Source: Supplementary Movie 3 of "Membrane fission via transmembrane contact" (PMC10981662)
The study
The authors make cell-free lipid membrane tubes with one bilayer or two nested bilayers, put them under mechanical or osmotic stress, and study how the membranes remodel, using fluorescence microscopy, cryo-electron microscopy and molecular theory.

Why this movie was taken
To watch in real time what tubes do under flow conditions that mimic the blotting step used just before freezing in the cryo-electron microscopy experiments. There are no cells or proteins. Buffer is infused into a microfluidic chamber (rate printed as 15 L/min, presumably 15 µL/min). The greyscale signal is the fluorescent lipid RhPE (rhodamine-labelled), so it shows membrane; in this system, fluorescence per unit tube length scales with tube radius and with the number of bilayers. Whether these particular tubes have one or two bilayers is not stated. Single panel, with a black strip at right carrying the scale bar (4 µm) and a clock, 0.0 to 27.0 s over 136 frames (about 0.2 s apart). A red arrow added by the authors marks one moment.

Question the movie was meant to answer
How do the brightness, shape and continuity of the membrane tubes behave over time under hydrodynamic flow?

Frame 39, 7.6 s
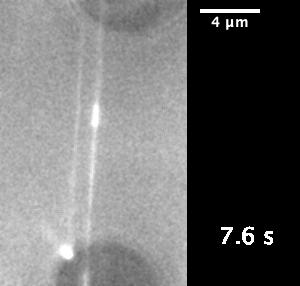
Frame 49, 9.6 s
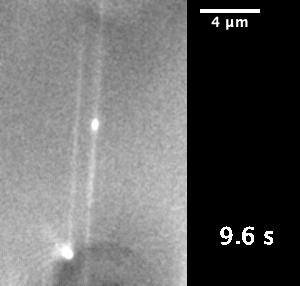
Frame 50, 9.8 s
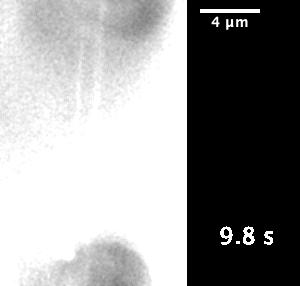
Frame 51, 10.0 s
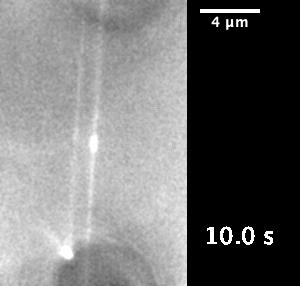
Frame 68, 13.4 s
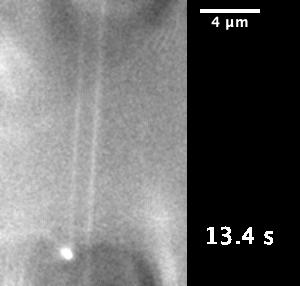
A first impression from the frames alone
A membrane packet reverses for about 2.7 µm, then resumes its course. Seen: after advancing at 4-6 µm/s, the packet slips back toward the near support between 9.6 and 10.4 s, around the dense lipid cloud at 9.8 s. It then turns and leaves at up to 7 µm/s, while the tube and the neighbour's deposit stay in place. Inference: a one-way tension gradient explains this poorly. A brief flow reversal, a tension pulse or membrane flowing within the tube could each do it, so the packet may act as a local sensor of axial force.

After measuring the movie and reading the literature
A lipid bulge briefly backs up along a tube
In one movie of hair-thin fat-membrane tubes in flowing buffer, one of three bright lumps travelling along a tube slowed, slid backward about 2.7 micrometres in under a second and then went on its way; what pushed it is not known.

What pushed the lump could not be tested. No in-focus particle shows the local flow during the reversal, the tube carries no marks, and the event happens once. The motion itself is clear.

The tubes are strung between two pillars in flowing buffer. Three bright lumps of membrane travel up the brighter tube between about 3 and 12 s. One of the three reverses. Its fitted position is 124 px in frame 49, then 144, 157 and 164 px in frames 51 to 53, before it climbs again. At 15 px per µm that is a 2.65 µm slip in 0.8 s. Frame 50 is washed out by a bright cloud, yet two backward steps follow in clear frames. The lump is shortest, hence least blurred, at both turning points. It stays on the tube and no second lump is present. The deposit on the lower pillar moves by about one pixel. Both of the first reader's refuting conditions fail.

The lump was slowing before the cloud arrived. A cloud at 7.2-7.4 s passed without a net reversal of the second lump, so a bright cloud is not enough. The background offers a clue: a strong shadow edge is seen in frame 51, moves about 22 px by frame 53, stops as the lump turns, and stays. I infer that something large and out of focus drifted in, about 50% likely as the cause. The set-up uses 40 µm lipid-coated beads, but the object is unidentified.

Several measurements go against this reading or leave it weak. The edge moves opposite to the lump, its arrival is not tracked, and the background changed as much earlier without a reversal. The tube above the lump brightened by about a quarter for three frames while its neighbour did not, but an overlapping window barely shows it, and whole-tube brightness did not change. So backflow, a tension pulse, a pump hiccup and intrinsic tube dynamics all remain open.

The opened text, figures and supplements do not report the event. The authors attribute bulges to tension gradients made by flow. The nearest paper opened is theory for a solid particle sliding inside a membrane tube. What is left as new is one reversal of one flow-driven bulge. Two closer papers, on pearling and on the pillar chip, were not available to me.

I rate it a confirmed single event, probably a mobile bulge answering a brief disturbance in unsteady flow. Its use as a force gauge is an idea to test.

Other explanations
Chamber-wide flow reversal (pump or tubing hiccup), about 25%. For: would push the packet directly and could explain slowing before the cloud. Against: the out-of-focus edge moves up in 51-53, at unknown depth; clouds again rise from below by 54-57, so it must be brief. Not excluded.
Intrinsic tube dynamics (tension relaxation, membrane release at a pillar, bulge drift), about 20%. For: slowing precedes the cloud. Against: 0 of 2 other packets did it; coincidence with the new edge.
Different packets at 9.6 and 10.0 s, about 2%. Against: one packet in every readable frame 45-62, and backward steps continue in clear frames 51-53.
Stage drift, focus or display artefact, about 1%. Against: deposit and tube axis stay put.
Steady one-way tension gradient alone: does not account for a reversal unless its sign changes. Thermal diffusion: unlikely from the successive same-direction steps (inference, not calculated).

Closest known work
Nearest opened: PMC6334941 (passages read): theory of a solid particle inside a fluid membrane tube, making a bulge whose mobility depends on tension. Same: a bulge sliding along a tube. Differs: enclosed solid, no external flow, no reversal.
PMC10981662 (source, opened): bulges attributed to flow-made tension gradients; no packet motion found.
PMC3211838 (opened, passages): nanotube size set by tension and reservoir junctions; no travelling bulge in the passages read.
Search openings only: PMC7018976 (static beads from heterogeneity), PMC13627768 (mitochondrial pearling review).
Lyu 2021, cited in the review file for pearling, and Martinez Galvez 2020, the pillar chip, were not opened; either could contain moving pearls.
What is left as new: one recorded reversal of one flow-driven bulge.

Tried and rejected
Texture cross-correlation, to see whether the tube membrane itself moves: peaks of 0.2-0.4 at inconsistent lags, and at lag -2 px during 51-53 where the packet moved 7-13 px; no positive control, so uninformative. Brightness above and below the packet: position-dependent contrast dominates. Whole-tube median brightness: 18.9-23.6 before (frames 44-49) and 20.2-23.3 in 51-58, no clear change. Tracers in frames 51-53: none found. Streaks of free particles appear only later. Matching packet on the left tube: none. Background pattern correlation: does not single out this event.

